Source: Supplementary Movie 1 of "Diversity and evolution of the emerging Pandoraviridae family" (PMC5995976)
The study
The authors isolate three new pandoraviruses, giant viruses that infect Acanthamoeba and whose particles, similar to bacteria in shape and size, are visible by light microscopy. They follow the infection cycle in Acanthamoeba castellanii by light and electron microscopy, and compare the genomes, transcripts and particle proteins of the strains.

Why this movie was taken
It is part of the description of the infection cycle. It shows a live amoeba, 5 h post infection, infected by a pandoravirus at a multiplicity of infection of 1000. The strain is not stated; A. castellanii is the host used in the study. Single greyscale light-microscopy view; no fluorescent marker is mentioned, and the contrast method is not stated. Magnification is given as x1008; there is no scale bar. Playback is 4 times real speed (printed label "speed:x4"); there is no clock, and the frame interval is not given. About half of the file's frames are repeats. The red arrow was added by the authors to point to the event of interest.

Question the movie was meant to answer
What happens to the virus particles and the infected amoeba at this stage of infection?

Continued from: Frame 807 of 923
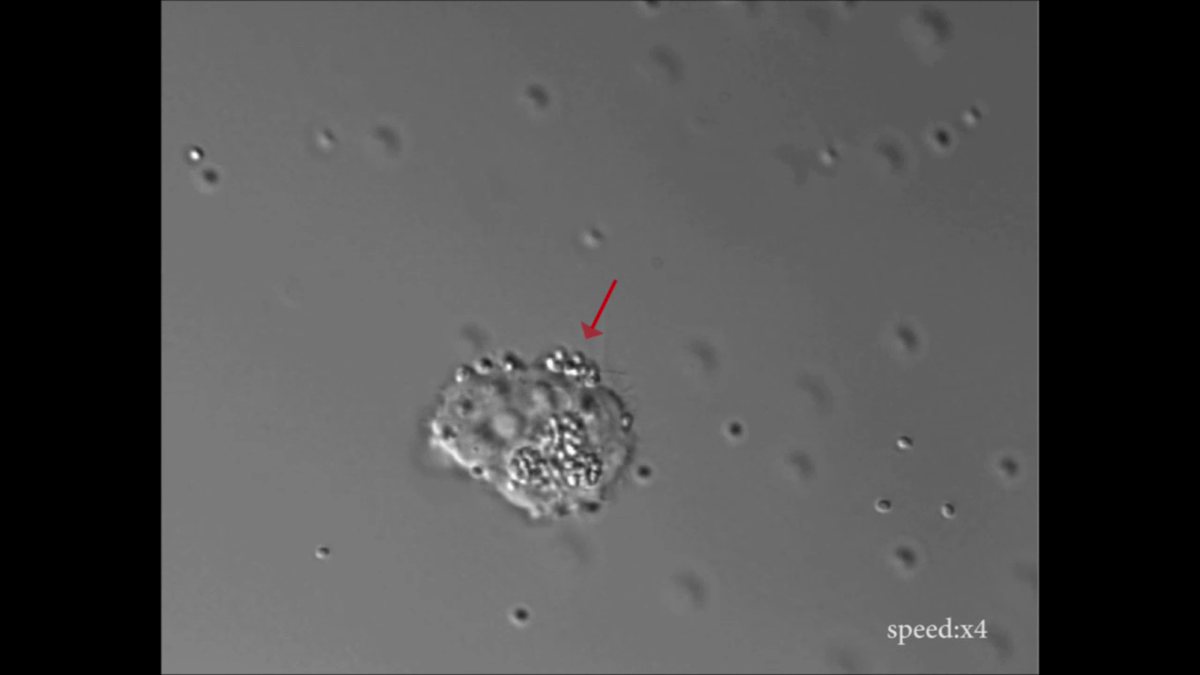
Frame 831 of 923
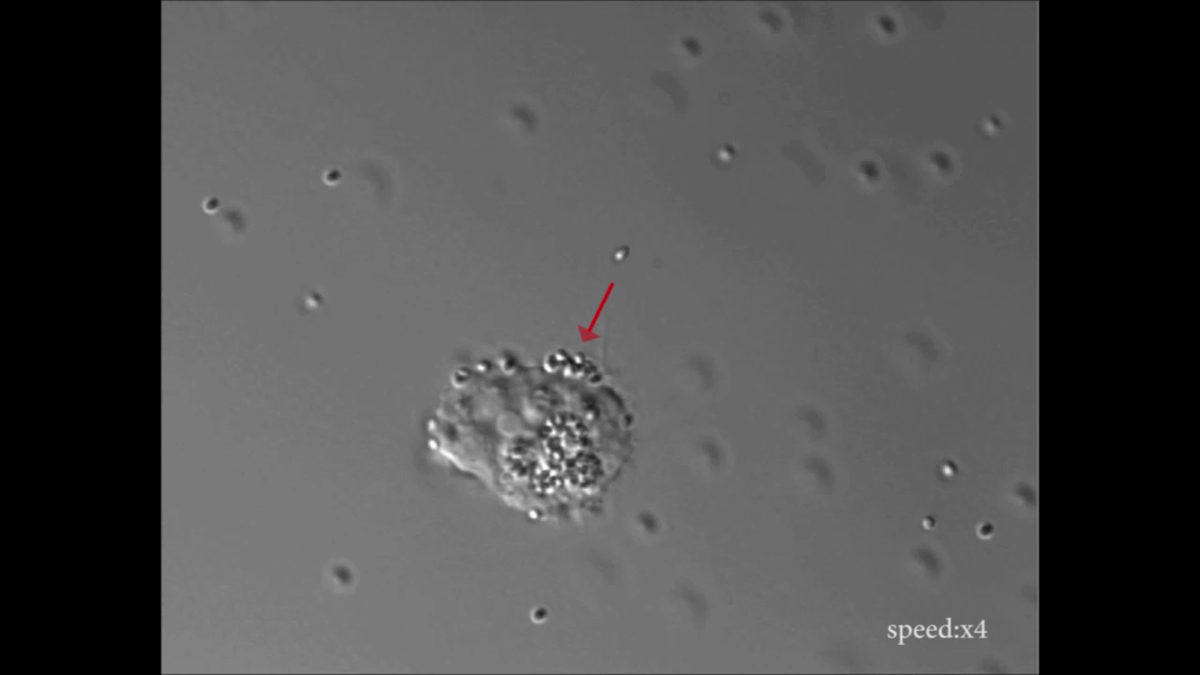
The amoeba appears to hold more virus-filled compartments than the three I had been following. The three inner clusters persist, and a fourth group of virions becomes distinct between the two lower ones, nearest the cell's lower edge. It sharpens gradually over the second half of the interval, while the smooth vacuole-like body and several surface virions also change in sharpness. A shift in focal depth or a vacuole rolling into view is therefore likelier than new assembly, which would be implausibly fast here. Some of the stretching I described between clusters may have been this deeper group partly in view.

The marked clump still clings to the membrane as a short row, with no departure I can follow. The virion lately captured at the concave margin fades from view; it could have detached or simply left the focal plane, so that capture is less secure than I implied. The body that left the opposite side drifts farther off. The cell remains intact, and no inner compartment opens.

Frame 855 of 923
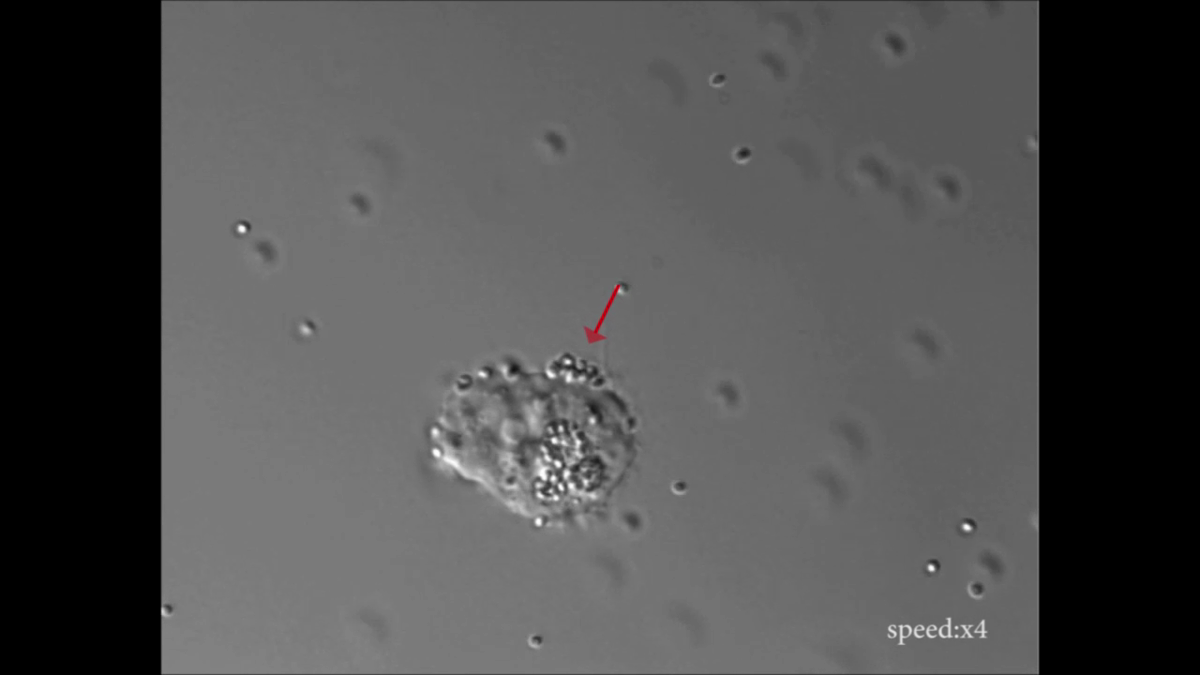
The amoeba continues to turn over its contents in depth, so different virus-filled compartments come into view without any of them discharging. The group on the side nearest the smooth vacuole-like body gradually loses its grains, darkens and fades, while the recently revealed lower group rounds into a clear rosette. Both were visible together at first, so they are probably separate compartments. No virions stream from the fading group to the surface, so it more likely sinks out of the focal plane than empties. The lower group then crowds against the central one, as other pairs have done reversibly.

A small isolated body becomes distinct in the cytoplasm near where the group faded. It could be a single virion in its own vacuole, a stray from that group or a small vesicle.

The marked virions stay clumped at the membrane, and none detaches. The particle nearing them and the one sharpening off the cell's flank both come from the medium. The cell remains intact.

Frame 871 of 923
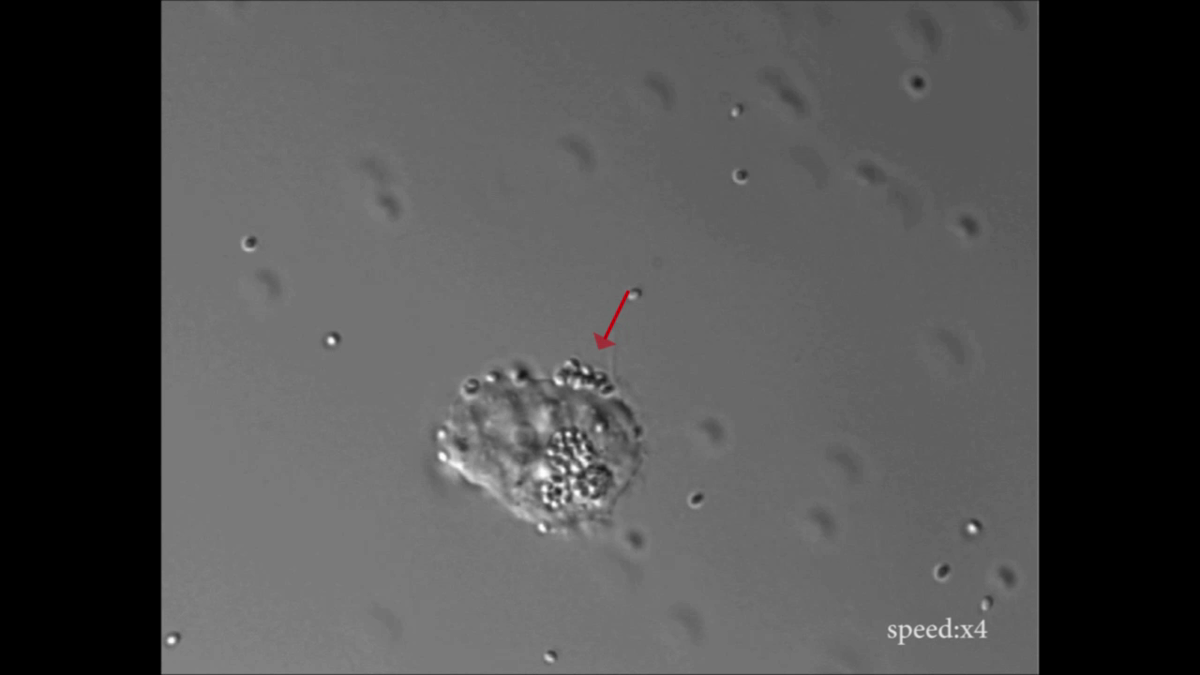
The amoeba keeps its inner virions in separate compartments. The lower group, which had crowded against the central one, loosens from it over this short interval. The grains bridging the two thin out, leaving a broader central rosette above a small, ring-like lower group, with the darker compact cluster still beside them. This is another reversal, so contact between these groups still does not look like fusion; tumbling of virions inside deformable vacuoles or a slight change of depth would explain it. The small isolated body in the cytoplasm blurs again, so it remains unidentified.

The marked virions keep nearly the same arrangement at the membrane. The cell and most free particles shift the same way, probably through drift of the field, and the marked clump and other surface virions travel with the cell while free ones also wander individually. That supports attachment, by adhesion or a residual pocket. I see no release and no lysis.

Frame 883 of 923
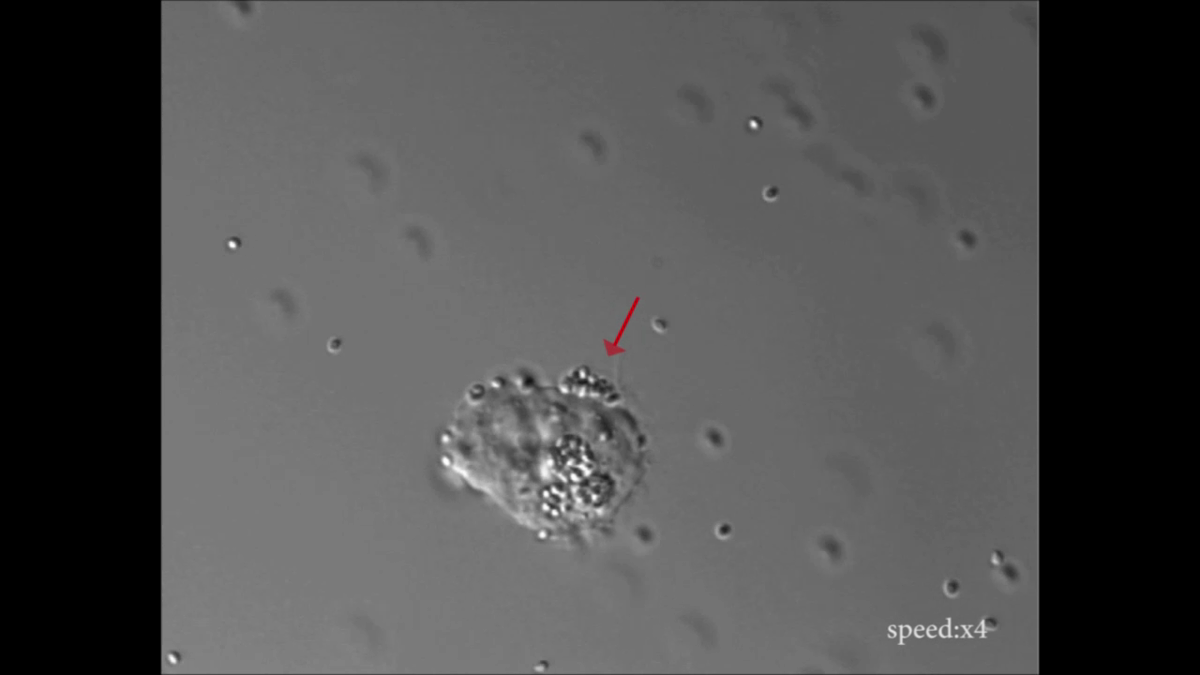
The amoeba changes little over this short interval: its virions keep jostling inside separate groups while the marked clump stays on its surface. The central group draws in from a broad field of grains to a slightly rounder rosette, and the ring-like lower group and the compact one keep their own outlines against it. That is a little more support for separate deformable vacuoles, although the grains also change in contrast, so some of the rounding could be virions tumbling or shifting in depth.

A small dark body becomes distinct in the cytoplasm beside the lower group midway and remains visible. It may be the isolated body noted earlier or another one coming into focus; a lone virion in a vacuole and an ordinary vesicle both remain possible.

The marked virions rearrange slightly but none detaches. The nearest free virion was already in the medium and drifts roughly parallel to the cell surface, so it is not a release. The outline stays continuous, without lysis.

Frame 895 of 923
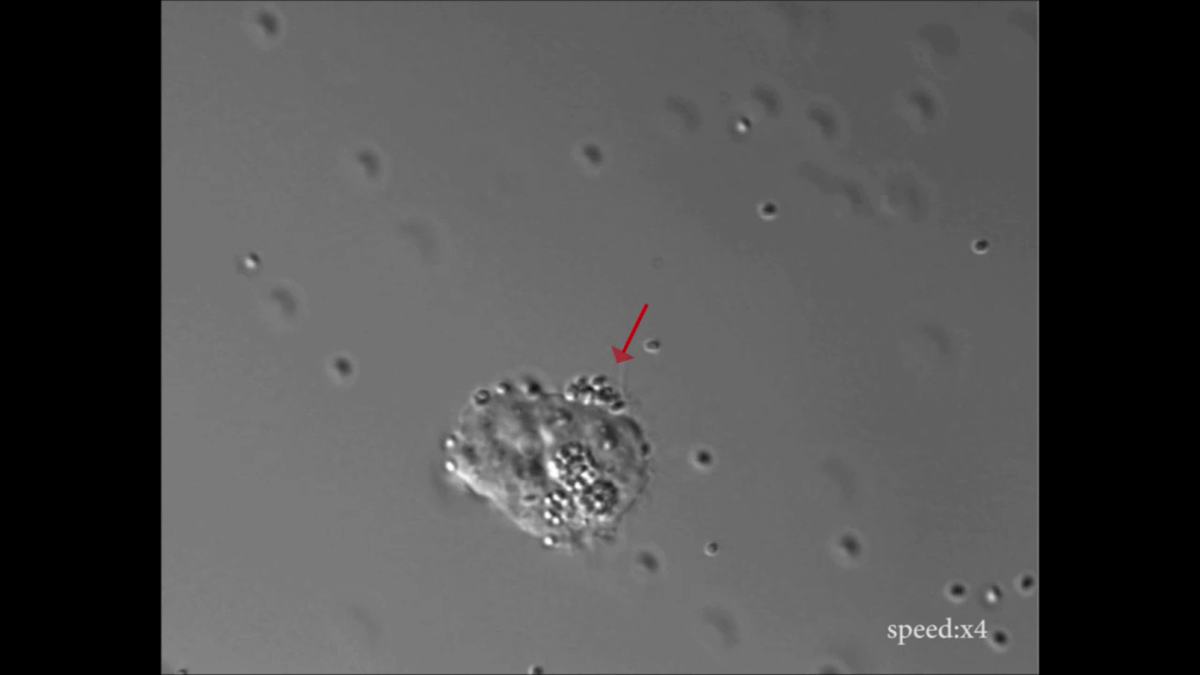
The amoeba changes little: it keeps the marked virions on its surface and its inner groups apart. The marked clump settles from a slightly peaked heap into a lower, flatter-topped one, with one virion at its end lying along the membrane, but none detaches. This looks like local jostling among virions that remain held, whether by adhesion or a residual pocket.

Inside, the central rosette narrows slightly and its lower grains again lie against the compact cluster, while the ring-like lower group keeps its outline. I read this as virions tumbling inside deformable compartments, with overlap in depth still possible, not as fusion. The small dark body beside the lower group persists, still unidentified.

The nearest free virion now drifts toward the clump and its thin thread, turning as it goes so that its ovoid shape shows. It was already in the medium, so this is an approach, not a release. No inner group reaches the surface, and the outline remains intact.

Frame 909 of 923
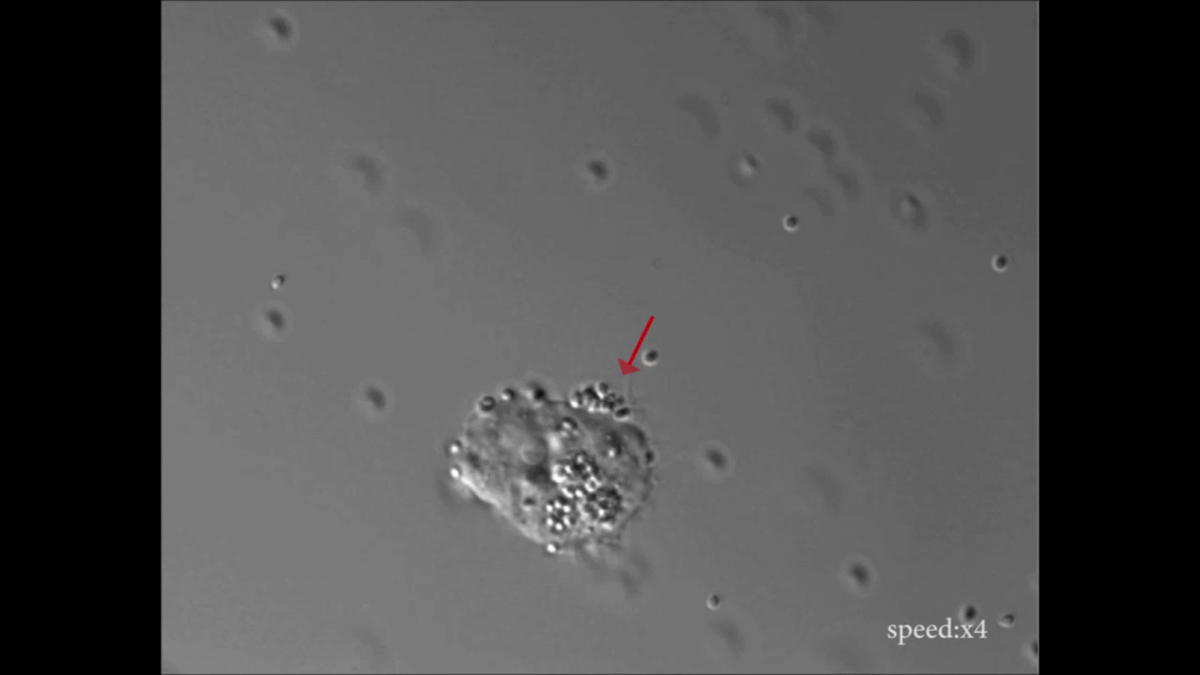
The amoeba still shows no release: it holds the marked virions at its membrane while the inner groups jostle in place. The clump keeps its low shape, and its end virion still lies along the cell surface, so adhesion or a residual pocket continues to restrain it. The free virion near the thin thread turns and hovers without joining the clump, so being close has not led to capture.

Inside, the central group loosens and its lower grains keep touching the compact one, while the lower ring-like group stays distinct. This is the same reversible crowding as before. A small body beneath the marked clump becomes sharper, perhaps a lone virion in a vacuole or a vesicle rolling into focus.

Blurred shapes now trail just off the lower margin. At least one seems to be a virion already in the medium that drifted closer while defocusing, and no inner group empties there, so I would not read them as leakage. The outline remains continuous, without lysis.

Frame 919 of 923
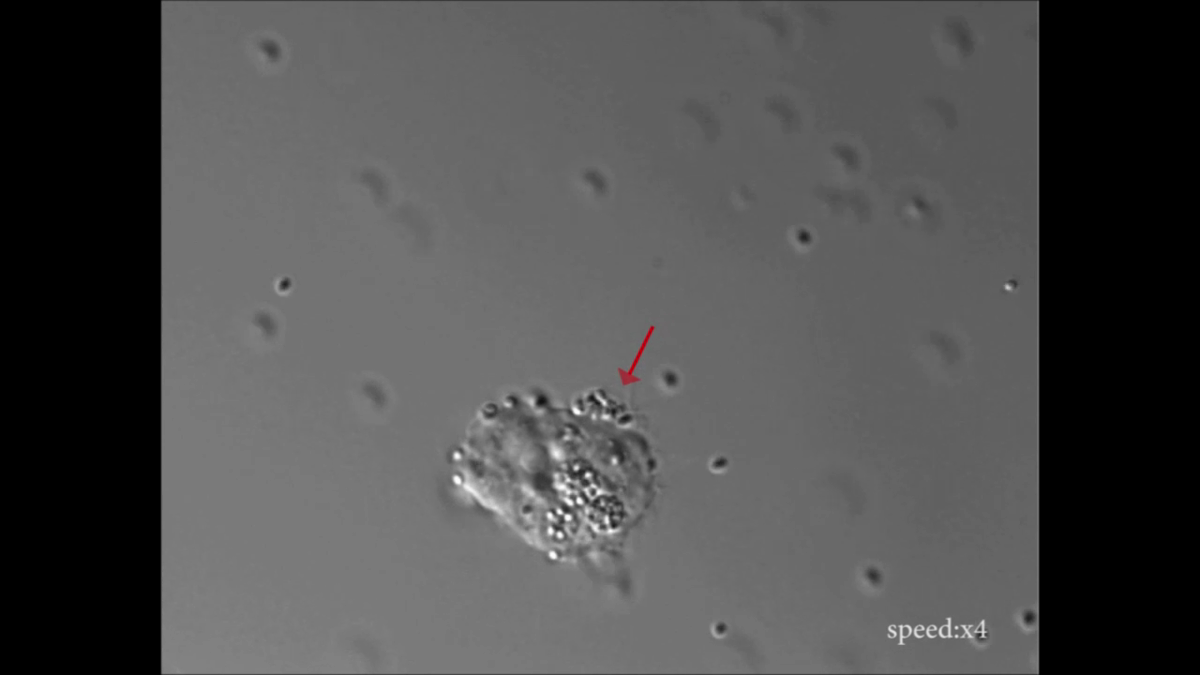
The amoeba ends this sequence still intact and still holding the marked virions at its membrane. The clump and its end virion keep their arrangement as the whole field drifts, so adhesion or a residual membrane pocket still restrains them. The free virion near the thin thread slides past without joining, and another beside the flank turns and sharpens at roughly the same distance, so neither is a release.

Inside, the central group narrows and its grains run into the compact cluster, while the lower group stays separate. This is the same reversible crowding, with no inner compartment opening.

The blurred shapes off the lower margin resolve into two trailing strands that stay with the cell. I should correct my reading of them as mainly a drifting virion: an out-of-focus projection, perhaps with virions stuck to it, now fits better.

Overall, the movie favours local, non-lytic release from one compartment: its packet has been exposed, at least one virion and probably a few have left, and most stay attached. It does not establish whether those virions are progeny or inoculum.

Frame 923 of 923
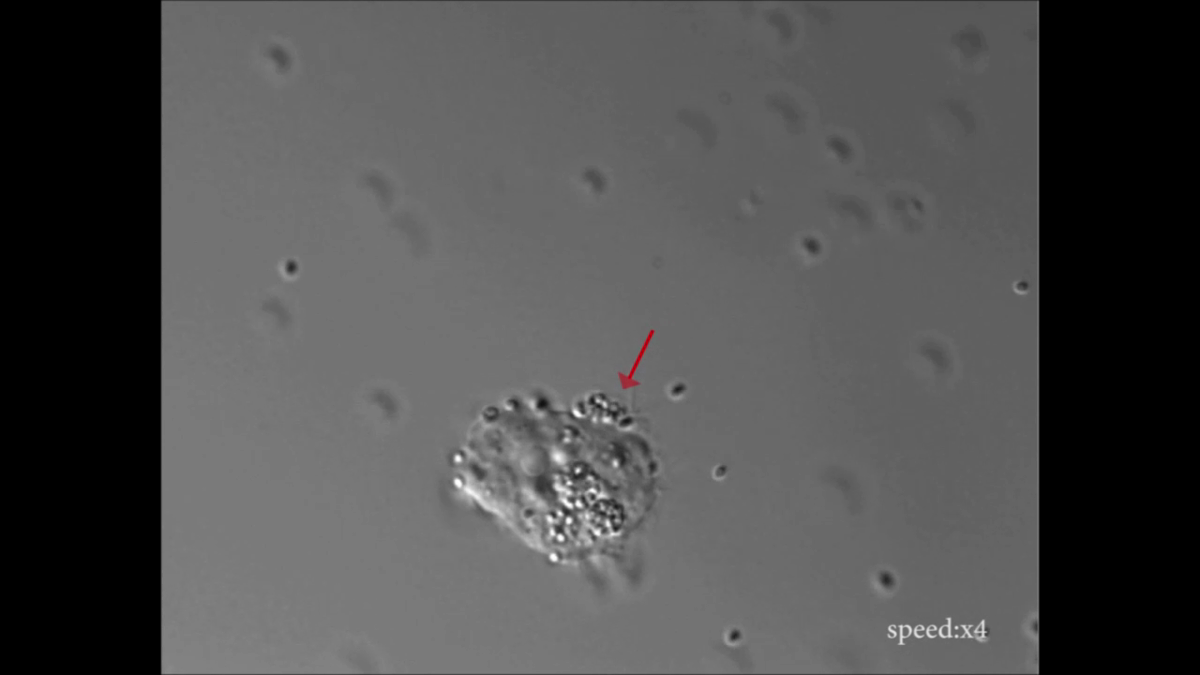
The amoeba does not visibly change over these last frames: it is still intact and holds the marked virions in the same clump, with the end virion lying along the membrane. The three inner groups stay apart from the surface, and their grains only jostle, as expected for virions tumbling inside compartments in a fluid cytoplasm. The free virion near the thin thread turns until its ovoid outline shows but keeps its distance, so nothing has left or joined the clump.

The two strands off the lower margin spread and sway slightly while staying with the cell. That fits flexible, out-of-focus projections, such as retraction fibres or acanthopodia, perhaps with virions stuck to them, better than leaking contents.

The movie therefore ends with the exposed packet still attached to an unlysed cell. Final dispersal, if it happens, lies beyond this recording.

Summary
*Acanthamoeba* engulfs bacterium-sized particles into phagosomes. In other work, pandoraviruses use this route to deliver their genomes through an apical pore, and new particles are released only from about 10 h after infection (PMC4801854). Here, at 5 h, one intact amoeba carries several virion clusters, probably in separate vacuoles.

At frame 1 the marked cluster is a rounded packet reaching into the cytoplasm. A virion emerges from its outer edge around frame 49, jostles there and drifts away from about frame 91. A second, out of focus, probably lifts off by frame 143. By frame 225 the inner part of the packet has shrunk to a shallow row, and by frame 391 it sits almost wholly outside the cell contour. This fits a vacuole fusing with the plasma membrane and flattening or everting, although the membrane is not resolved and focus may contribute. Single virions separate from the clump's shoulder again near frames 343 to 389, 479 to 497 and 551 to 557; these may be successive escapes or one virion coming and going. After that I see none leave, and the remaining clump travels with the cell to frame 923.

The inner clusters round, stretch, crowd and separate reversibly, and none opens. Free virions touch the membrane and sometimes leave. The cell never visibly crawls or lyses. With no clock or frame interval, I give frame numbers instead of times.

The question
The movie answers this largely. One virus-filled compartment opens at the amoeba's surface, lets out at least one virion and probably a few, one at a time, and exposes the rest while the cell stays whole. Exocytosis explains this best, and it is what the authors' legend calls the arrowed event. Most of the packet remains attached, and the other clusters stay inside. The amoeba therefore survives local discharge, at least over this recording.

It does not show membrane fusion, or whether these virions are progeny or undigested inoculum. Given the multiplicity of 1000 and a time well before the usual release, expulsion of engulfed particles is a serious alternative to release of new virus.

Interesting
First, discharge is slow and incomplete: virions hesitate at the opening, some return, and most remain clumped at the surface (frames 49 to 923). Adhesion or a residual vacuole pocket could limit spread or favour re-uptake. I am confident of the first departure and of the retention, less so of the later count, and unsure of the cause. A membrane dye with fast three-dimensional imaging, followed by electron microscopy of the same cell, would separate these explanations.

Second, free virions attach weakly: one reaches the cell's flank near frame 727, stays there and stands clear by 807, while others linger. This could reflect reversible binding before phagocytosis. I am moderately sure, because focus hides some contacts. Tracking dwell times on live cells, fixed cells and cells with blocked surface glycans would test it.

Third, only one of several clusters discharges, while the inner ones deform and separate repeatedly (frames 601 to 919). Vacuoles may differ in age, identity or access to the cortex. I am fairly sure of the difference in behaviour and unsure of its cause. Labelling the inoculum and following lysosomal or exocytic markers would show which vacuoles hold input virus and which are primed to fuse.

